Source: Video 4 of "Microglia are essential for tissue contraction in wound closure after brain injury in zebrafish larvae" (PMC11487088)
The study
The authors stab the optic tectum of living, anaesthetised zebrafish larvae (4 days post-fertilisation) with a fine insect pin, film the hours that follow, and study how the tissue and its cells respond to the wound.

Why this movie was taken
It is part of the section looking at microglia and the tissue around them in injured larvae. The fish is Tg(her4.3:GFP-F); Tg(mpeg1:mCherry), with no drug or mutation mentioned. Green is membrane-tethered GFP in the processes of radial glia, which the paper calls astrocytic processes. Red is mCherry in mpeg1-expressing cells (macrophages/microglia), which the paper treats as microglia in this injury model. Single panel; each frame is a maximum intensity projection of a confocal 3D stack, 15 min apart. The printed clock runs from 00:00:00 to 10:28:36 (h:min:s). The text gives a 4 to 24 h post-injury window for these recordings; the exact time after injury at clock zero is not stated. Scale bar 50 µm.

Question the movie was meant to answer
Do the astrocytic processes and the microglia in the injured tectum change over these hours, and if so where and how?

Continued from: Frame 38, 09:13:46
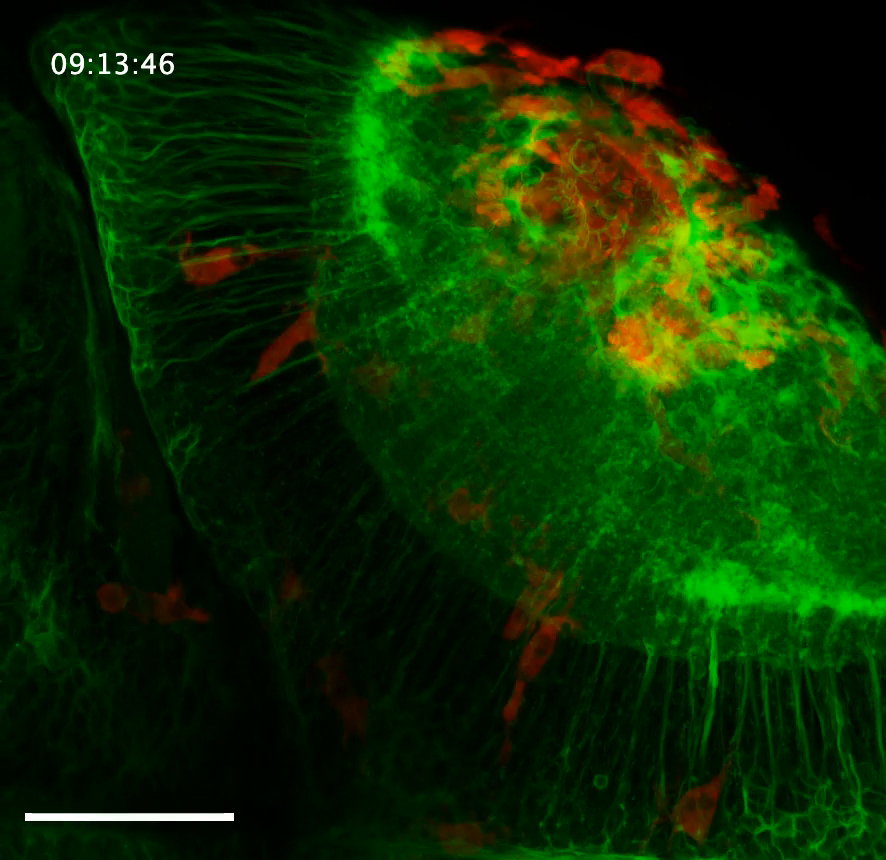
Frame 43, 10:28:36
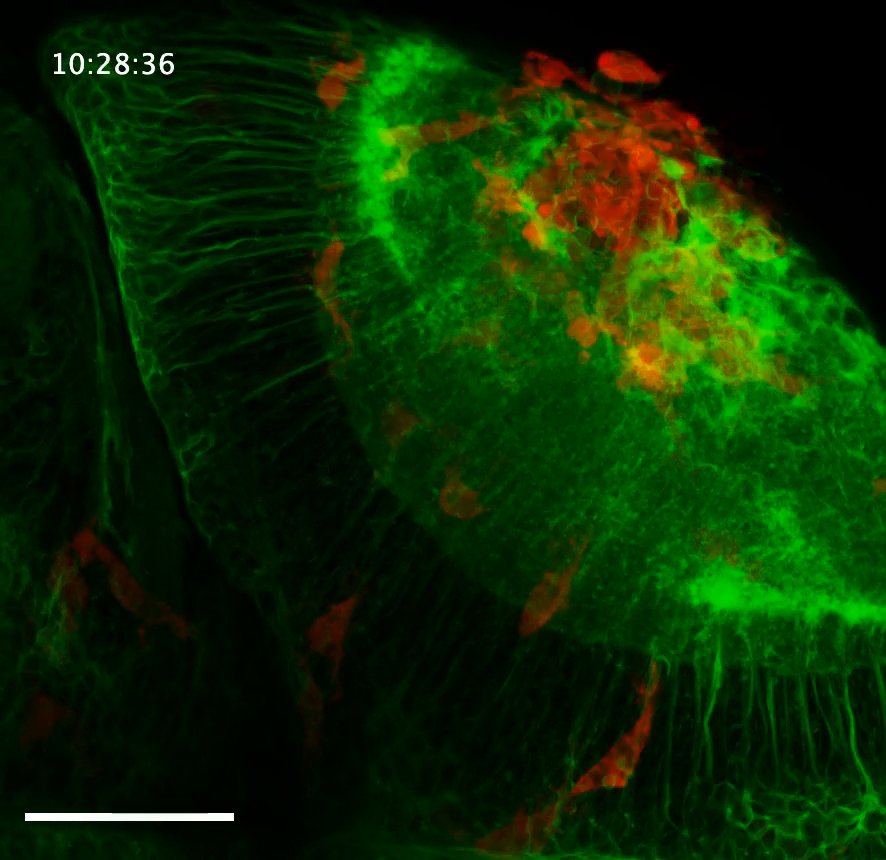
The outer-wound microglia consolidate around the nest instead of finishing with it, while glial membrane inside it reaches its lowest level. By 09:43 large, round GFP-lined compartments stand out again, so the crumpling itself did not last. From 09:58 a denser mCherry-positive mass fills and partly masks the nest, consistent with cells packing in around, or engulfing, debris. GFP there, compared with nearby felt, is now about 40% below its starting level, so removal has advanced even though compartments remain. The deep cluster loosens: its thin process shortens, and small rounded mCherry-positive bodies lie between it and the nest, perhaps cells or fragments moving between them.

A microglia at the neuropil's outer margin keeps an arm stretched woundward. Another, probably the cell seen among the shafts, travels about 50 µm to the neuropil border, largely across the shafts, so these are not obligatory tracks. One border cell leaves toward the ventricle by 10:13. Arrivals have not enlarged the crowd much: mCherry-positive area around the wound is only about 5% above that at clock zero.

After ten hours, the distant scaffold keeps its architecture, apart from a slow drift of the whole tectum. Felt nearer the wound has been drawn toward it by about 2 µm, and 3 to 4 µm on the deep flank. This slow convergence fits tissue closing in, probably with help from microglial pulling. Sustained glial thickening is not demonstrated.

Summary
Radial glia span the larval tectum from ventricular somata to neuropil, and microglia move through this framework to handle injury debris. At 00:00:00 the outer neuropil is already disrupted, with coarse GFP loops and crowded, mostly rounded mCherry-positive cells, so the first response came before filming. By 01:29 more microglia converge from surface and neuropil, while others patrol or turn back; the crowd is renewed more than enlarged, its area ending about 5% above the start.

In the outer wound, microglia surround a nest of GFP-lined compartments about 40 µm across. Their enclosure opens by 03:59 as a GFP-lined bulge leaves the tectal surface, re-forms by 05:14, closes most fully from 06:14 to 06:44 and loosens by 07:58; at 10:28 a denser mCherry-positive mass partly masks the nest. GFP in the nest falls about 40% relative to nearby felt over the movie. This is probably collective, slow phagocytosis, though expulsion and overlap in depth also contribute possibilities. From about 05:14 the glial felt near the wound is drawn inward. Farther shafts and felt keep their architecture.

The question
The movie answers this partly. Microglia clearly change: they reshape within 15 minutes, travel at roughly 1 µm per minute, and remain crowded at the wound (00:00:00, 01:29:48, 03:59:28, 10:28:36). Glial processes change in three ways near the wound: open loops become packed compartments (00:00:00, 07:58:56), GFP leaves the nest (03:59:28, 10:28:36), and surrounding felt shifts toward the wound by about 1.5 µm at 05:14:18 and about 2 µm at 10:28:36, reaching 3 to 4 µm on the deep flank. Neuropil beyond about 75 µm does not converge once whole-tectum drift is allowed for. The scaffold is therefore slowly drawn in rather than static. Microglial traction is a likely cause, since faster recordings from the same study show microglia gathering these processes, but no force is measured here. Without an uninjured control, the minutes after the stab or single optical planes, the movie cannot exclude growth, tissue collapse or depth changes, nor establish reactive gliosis.

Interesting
1. Felt moves inward near the wound but not far from it, and a glial strand is repeatedly tented at the nest border (04:29:24, 05:14:18, 06:44:06). Microglia may pull, or damaged tissue may collapse. I am fairly confident of the movement and only moderately of the cause. Cutting a microglia-process contact, blocking actomyosin in microglia, and microglia depletion would test it.

2. GFP-lined compartments persist for hours, longer than the roughly 86 min that spinal-cord microglia stay rounded while clearing a killed neuron (PMC4553390). They could be phagosomes carrying glial membrane, or glia wrapped around swollen or dying cells; similar sacs leave the surface after 03:59:28. Single z-planes with a lysosome marker would separate these.

3. Rounded GFP outlines, about 6 µm across, appear singly in the cell-body layer near the ventricle, away from the wound (01:29:48, 03:59:28, 07:58:56). They could be dividing or detaching progenitors, or dying cells; I have low confidence in either. Nuclear, mitotic and death markers in injured and uninjured siblings would test this.

4. Microglia repeatedly stop at the neuropil border, yet some later leave (07:58:56, 10:28:36). Tissue packing may slow them, or local cues may hold them. I have moderate confidence in the stalling and little in the cause; 3D tracking in injured and uninjured larvae would test it.

